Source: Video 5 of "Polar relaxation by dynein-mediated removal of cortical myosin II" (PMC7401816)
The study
The authors film myosin II in live one-cell-stage C. elegans embryos, kept in the eggshell and not flattened, and test how astral microtubules, the motor dynein and spindle position affect the cell cortex and cleavage furrow formation.

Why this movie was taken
It is one of the dynein perturbations. The embryo is depleted by RNAi of LIN-5, the NuMA orthologue and a dynein regulator. It expresses NMY-2::GFP (non-muscle myosin II tagged at its endogenous locus), shown in greyscale, brighter where there is more myosin II. Single panel, midplane, anaphase, spinning disk confocal; the method is five z-slices 0.5 µm apart per time point. Chromosomes are not labelled, but the paper says they can be seen as dark zones in the NMY-2::GFP signal. Frames are 0.72 s apart; the printed clock runs from 0.0 to 59.8 s, and whether 0 is anaphase onset is not stated. Anterior and posterior are not labelled. Scale bar 10 µm.

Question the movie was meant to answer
When LIN-5 is depleted, are myosin II particles seen in the cytoplasm during anaphase, and if so, how do they move?

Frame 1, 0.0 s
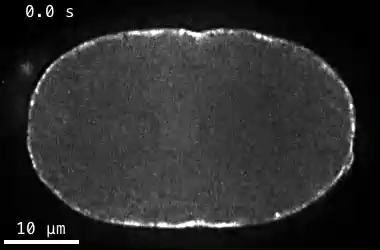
This one-cell embryo is preparing to divide by gathering myosin II into a contractile band around its middle. NMY-2 works with actin in the cortex under the membrane. In anaphase, RhoA activated by its GEF ECT-2, guided by centralspindlin on the central spindle, promotes equatorial contractility, while astral microtubules and other cues from the spindle poles keep contractility low at the cell poles. LIN-5, with GPR-1/2 and Gα, anchors dynein at the cortex, where it pulls on astral microtubules and separates the spindle poles. Dynein could also carry myosin off the cortex inward along the asters; myosin particles in the cytoplasm would be a sign of that. Depleting LIN-5 tests whether such particles still appear and move, though it should also weaken spindle pulling and so alter aster position.

Here furrowing has apparently just begun: NMY-2 is densest at the equator, where the cortex dips slightly on both sides. Thinner, punctate myosin still lines both poles, so the polar cortex is not cleared. The cytoplasm holds a mostly diffuse pool with faint specks close to the noise; one frame cannot show whether any are particles in transit. Chromosome shadows are not distinct enough for me to place the spindle or stage anaphase precisely.

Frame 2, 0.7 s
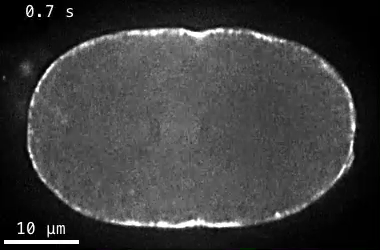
Over 0.7 s the cell barely changes: the equatorial cortex keeps its NMY-2-rich band and shallow dips, with no furrow advance I can measure. That fits cortical contraction, which usually needs tens of seconds to ingress. NMY-2 looks brighter throughout the cytoplasm and cortex at once, which more likely reflects image rendering than myosin recruitment.

I can now tentatively place the chromosomes, which I could not do at 0.0 s: a narrow NMY-2-poor zone, and a vaguer one about 6.7 µm along the long axis, flank slightly brighter cytoplasm near the cell centre. These are probably the separating sister sets, excluding myosin, with the spindle midzone between them, consistent with anaphase. If so, the midzone sits about 2.5 µm to one side of the dips, though the second shadow is too diffuse to be sure.

At least two faint cytoplasmic NMY-2 specks are in both frames, one about 5 µm inside the pole nearer the spindle. Neither moves by more than about 0.2 µm, so small myosin clusters may be present, but there is no sign of inward transport.

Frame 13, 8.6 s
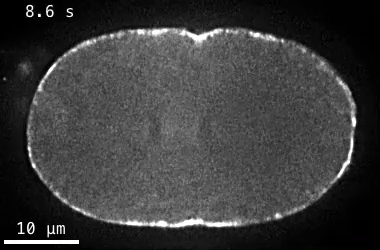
The equatorial cortex is now contracting measurably, but unevenly. Over about 8 s, one side sharpens from a shallow dip into an NMY-2-rich notch roughly 0.5 µm deeper, while the opposite side stays almost flat. Asymmetric furrowing is normal in this embryo, with a leading and a lagging edge (PMC12013513), so it need not result from losing LIN-5.

Cortical flow toward the equator has begun with it: on the leading side, myosin puncta on both flanks drift 0.3–0.4 µm toward the notch, while the slower side's cortex hardly moves. Faster contraction at the notch could drive this, or weaker polar cortex could let it slide. The far pole's leading-side flank is starting to fade, but both pole tips keep punctate myosin.

The two chromosome shadows are easier to see on either side of the brighter midzone, which strengthens the tentative anaphase reading. They remain about 6.7 µm apart, with no measurable separation. That fits weak cortical pulling without LIN-5, although the interval is short and there is no control here. The midzone still lies about 2.4 µm to one side of the furrow.

Near one pole, a faint cytoplasmic haze persists in roughly the same place, and a few specks hold position for 4–5 s. None moves inward, so there are cytoplasmic myosin particles but no transport so far.

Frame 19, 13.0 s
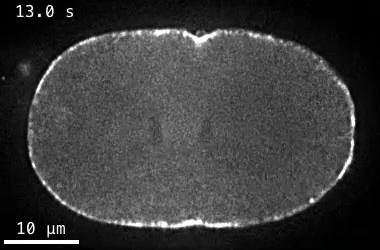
The equatorial cortex keeps contracting on one side only: its NMY-2-rich notch deepens by about 0.3 µm in 4 s, while the opposite side holds its band of myosin but barely moves. Myosin enrichment alone therefore does not predict ingression here; local tension, or how easily the cortex folds, probably differs between the sides. The leading side's flanks go on sliding about 0.2 µm toward the notch from both poles.

Both chromosome shadows are now distinct, making anaphase more secure. They lie about 6.8 µm apart, hardly more than before, consistent with weak spindle pulling, and the midzone remains about 2.3 µm to one side of the furrow.

Polar myosin is starting to fall unevenly. The far pole's leading-side flank has lost roughly 30% of its excess over the cytoplasm since the start, while that pole's tip is unchanged; at the pole nearer the spindle the tip is also somewhat dimmer. On the far pole's other flank, one punctum brightens at or just under the cortex, but it does not travel inward. Near the pole closer to the spindle, the faint haze about 4.5 µm inside the cortex flickers in place, so it yields no clear example of inward transport. Brief or dim particles could still be missed in this noise.

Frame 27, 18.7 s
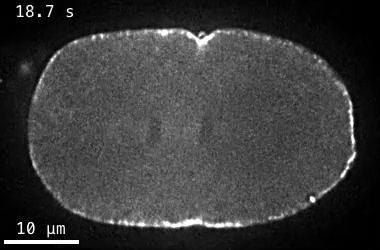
The cell is now reducing polar cortical myosin while keeping it at the equator. At the pole nearer the chromosomes, the tip falls from about 70% to a third of its starting excess over the cytoplasm, and the NMY-2-rich flank stretch dims largely in place. The far pole's tip stays bright, so bleaching or rendering alone is unlikely, but its leading-side flank also drops, to about 40%. Local inhibition from the nearby spindle pole or aster could explain why only the nearer tip clears; the fading far flank shows that closeness to the chromosomes is not the whole story.

Cortical flow contributes on the leading side: puncta slide equatorward by about 0.7 µm from the nearer pole, roughly twice as fast as before, and by about 0.3 µm from the far pole.

The leading notch deepens by roughly another 0.4 µm while the opposite side still lags. A small myosin-lined ring, about 1 µm across and probably a bleb, sits on the outer face of the notch. The chromosome sets are about 6.9 µm apart.

The cytoplasmic haze briefly looks more compact around 16 s, perhaps 0.5–1 µm farther in, then becomes fainter; that is too weak to count as inward transport. The far flank's punctum brightens but stays at the cortex, so visible loss from the poles has not been accompanied by clear myosin particles leaving them.

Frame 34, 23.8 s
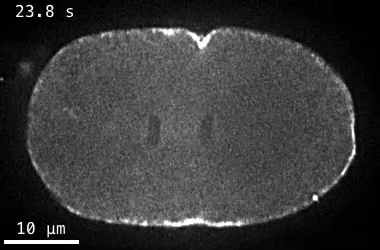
The cell is now drawing its cortex toward the equator from both sides as the pole nearer the chromosomes keeps losing myosin. A pair of NMY-2 puncta on that pole's flank shifts about 1 µm equatorward in 5 s, a brighter patch beside the leading furrow shifts about 0.7 µm the same way, and puncta on the far pole's leading flank move about 0.5 µm toward it from the other side. These convergent movements strengthen the case for cortical flow, driven by higher equatorial contractility and probably aided by polar relaxation. Closer to the nearer pole, the bright stretch fades largely in place, so local disassembly probably contributes too. The far pole keeps dimming along its leading flank but holds a bright cap.

The leading furrow deepens by about 0.3 µm and narrows, folding in the small ring at its mouth, while the other side remains a shallow fold. The chromosomes are about 7 µm apart, scarcely changed over this interval.

The cytoplasmic haze becomes more compact over the last two frames, now about 5.5 µm inside the clearing pole. It could be a small myosin cluster, but without a continuous inward path it still does not show transport.

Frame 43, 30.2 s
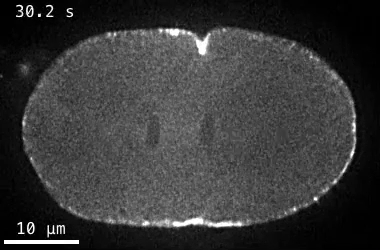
The pole nearer the spindle, which was losing myosin, now yields outward while the equator contracts. Its tip bulges about 0.7 µm as its flanks flatten, and the opposite pole hardly moves, so this is a change of shape and not cell drift. Furrowing probably raises cytoplasmic pressure, and the weakened cortex gives way. The tip then looks slightly more NMY-2-rich, perhaps from re-recruitment on the stretched cortex.

The leading furrow advances faster, by about 0.8 µm, closing into a dense fold, while the other side keeps a thick band with little ingression. Flank puncta and the patch beside the furrow move another 0.7 µm equatorward, continuing the flow. The far pole's bright cap thins into puncta, mostly late in the interval, and its flank punctum dims in place at the cortex.

The chromosomes stay about 7 µm apart. The compact haze fades without moving inward, which weakens the idea that it was a myosin cluster in transit.

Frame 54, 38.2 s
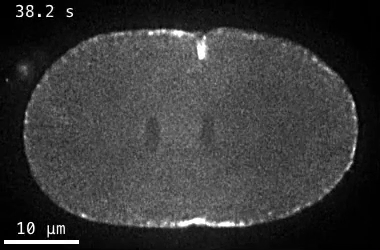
The leading furrow is changing from an open notch into a closed fold. Its walls come together and its tip advances about 0.6 µm, somewhat slower than before. NMY-2 concentrates at the tip while the mouth dims, as expected if tension is focused on the leading edge. The opposite side still lags, although its spindle-facing flank is now flowing equatorward by about 0.6 µm. On the leading side, puncta from both poles move 0.7–0.8 µm toward the fold, so cortical flow continues, though the patch beside the furrow slows late.

The bulge at the pole nearer the spindle relaxes: its tip draws back about 0.3 µm, its flank rounds outward, and the far pole extends slightly. Pressure probably redistributes as the far pole loses myosin; its tip falls from about two-thirds to less than half of its starting excess.

The chromosomes are about 7.3 µm apart, still separating slowly. Inside the pole nearer the spindle, the cytoplasmic haze returns with faint streaks roughly along the direction to the spindle. These could be myosin aligned with astral microtubules, but the brightest focus, about 5.5 µm inside the cortex, appears around 36.7 s and does not then move toward the spindle, so alignment is not evidence of transport.

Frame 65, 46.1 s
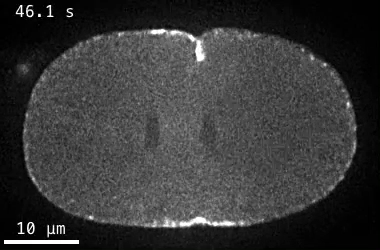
The equatorial cortex now gains myosin on its spindle-facing shoulder faster than the leading fold deepens. The leading tip advances only about 0.3 µm, while NMY-2 on the shoulder nearer the spindle consolidates into a nearly continuous strip joining the fold, whose mouth tilts about 0.5 µm that way. The shoulder patch itself has almost stopped moving. On the slower side, a flank punctum still flows about 1 µm equatorward, and the equatorial band gains myosin on the same spindle-facing flank.

Both gains lie roughly over the midzone, still offset from the furrow by about 2.4 µm. Centralspindlin-dependent RhoA activity may therefore be widening the contractile zone toward the midzone, although myosin piling up from polar flow could look similar.

The far pole's tip keeps losing its cap, falling to roughly a fifth of its starting excess and leaving scattered puncta. The chromosomes are about 7.5 µm apart.

Two cytoplasmic specks can now be followed. One, about 5.5 µm inside the pole nearer the spindle, holds its place until about 45 s and then fades. The other, nearly 3 µm inside the slower side, moves about 1 µm toward the equator, mostly between 43.9 and 46.1 s. It runs parallel to the cortex, not inward toward the nearer spindle pole. So myosin particles persist, but neither shows cortex-to-pole transport.

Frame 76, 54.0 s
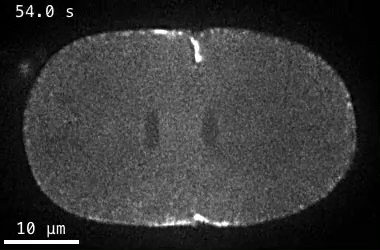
The equatorial cortex is concentrating its contractile myosin into the folds. On the leading side the NMY-2-rich seam becomes thinner and its mouth tilts further toward the spindle, while its tip stalls at about 4.4 µm, gaining less than 0.1 µm. The strip that joined it to the shoulder breaks into patches as intervening cortex dims, weakening the earlier suggestion that the contractile zone was widening toward the midzone.

The slower side finally sharpens from a buckle into a small fold, about 0.4 µm deeper. Its cortex on the flank away from the spindle, nearly still until now, moves about 0.6 µm toward the fold and its myosin thins, probably through cortical compaction plus local turnover.

The far pole's flank puncta keep fading. The chromosomes reach about 7.65 µm apart, a gain of about 0.15 µm, so separation is slow but not stalled.

The speck inside the slower side's equatorial cortex pauses until about 52 s, then resumes equatorward by about 0.7 µm. The cortex directly beneath it moves far less, so it is not simply carried with the cortex; cytoplasmic flow or stop-and-go transport are possible, but its path is not toward the nearer spindle pole. Near 47–48 s a focus also appears inside the pole nearer the spindle, about 1 µm closer to the spindle than the one that had faded. Without an unbroken path I cannot tell a step inward from a second particle.

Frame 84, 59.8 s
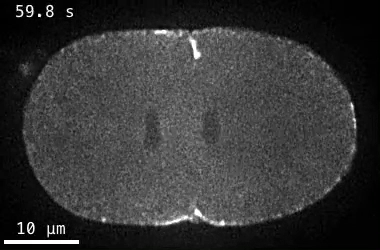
The contractile ring now ingresses mainly on the slower side: its fold deepens by about 0.6 µm and becomes pointed as the spindle-facing flank is lifted inward in an NMY-2-rich arc. On the leading side, the seam shortens and its inner tip withdraws by about 0.4 µm. The chromosomes and outer cortex do not shift with it, so this is not cell drift. Both sides probably belong to one ring under tension, so stronger contraction on the lagging side could pull the ring back that way, although partial unfolding of the leading fold could look similar.

Cortical flow continues: a punctum far out on the slower side's spindle-facing flank brightens and moves about 0.7 µm equatorward in 3 s. The far pole regains a short myosin-rich strip late, so its clearing was not permanent. Chromosomes are about 7.7 µm apart.

The speck under the slower side's cortex is lost after about 56 s, about 2 µm nearer the equator than where it was first seen. No cytoplasmic particle can be followed from the cortex inward to a spindle pole here or in the earlier notes. That fits a need for LIN-5 in transport, but noise and the lack of a control in this movie prevent a firm conclusion.

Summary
This embryo divides by building an NMY-2-rich contractile ring at the equator while cortical myosin falls at the poles. In C. elegans, the midzone promotes equatorial RhoA activity and the asters restrain polar contractility. Furrowing has begun at 0.0 s, so this is probably not anaphase onset, and myosin still lines both poles. By 13.0 s one side leads as a notch, while the other, also myosin-rich, stays nearly flat. Leading-side puncta drift toward the notch from both poles from the first seconds, fastest at about 0.10–0.15 µm/s around 19–38 s. The far pole's leading flank fades from the start; the tip nearer the spindle clears mainly from about 13 to 24 s and bulges around 30 s; the far tip clears from about 24 to 50 s and partly recovers. The leading notch closes into a fold, reaching roughly 4.4 µm deep by about 50 s. By 59.8 s its tip has withdrawn about 0.4 µm, while the lagging side forms a pointed fold. The chromosome sets separate only from about 6.7 to 7.7 µm, consistent with weak pulling without LIN-5, although a late stage of anaphase could also make separation slow.

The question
Myosin particles are visible in the cytoplasm, but few and dim, and none can be followed from the cortex inward to a spindle pole. Most hold their place: specks in the first seconds for 4–5 s, and one about 5.5 µm inside the pole nearer the spindle from about 37 to 45 s, within a haze that flickers in place throughout. The one clear traveller, under the slower side's cortex from about 42 to 56 s, moves about 2 µm toward the equator in stops and starts, not toward the nearer spindle pole. A focus about 1 µm closer to the spindle at 47–48 s has no continuous path. In an unperturbed anaphase embryo from the same study, a bright particle runs over 4 µm from near the cortex into the cell at about 0.36 µm/s, and nothing like it occurs here. This supports a need for LIN-5 in inward transport, but one embryo, one plane and noise leave brief or dim events possible.

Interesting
1. Both poles lose myosin without a visible inward stream. The tip nearer the spindle clears before the far tip, but one flank of the far pole fades as early. Local disassembly and cortical flow may suffice, or transport may go undetected. In other work, centrosomal Aurora A lowers cortical ECT-2, and ECT-2 asymmetry persists without dynein heavy chain (PMC9799973), so a dynein-independent route is plausible. I am confident of the clearing and its order, but not its cause. Imaging NMY-2 with labelled microtubules, with and without dynein, and photobleaching polar myosin could separate these.

2. The leading furrow stays about 2–3 µm to one side of the midzone. Polar clearing or flow may position it independently of the midzone. The offset is clear, its meaning uncertain. Labelling centralspindlin and active RhoA, and shifting the spindle, would test this.

3. Late in the movie the lagging side advances as the leading tip withdraws. The two sides may be mechanically coupled through one ring, or the leading fold may partly unfold. I am confident of the movement and unsure of the coupling. Laser-cutting one side while imaging the ring end-on would test it.

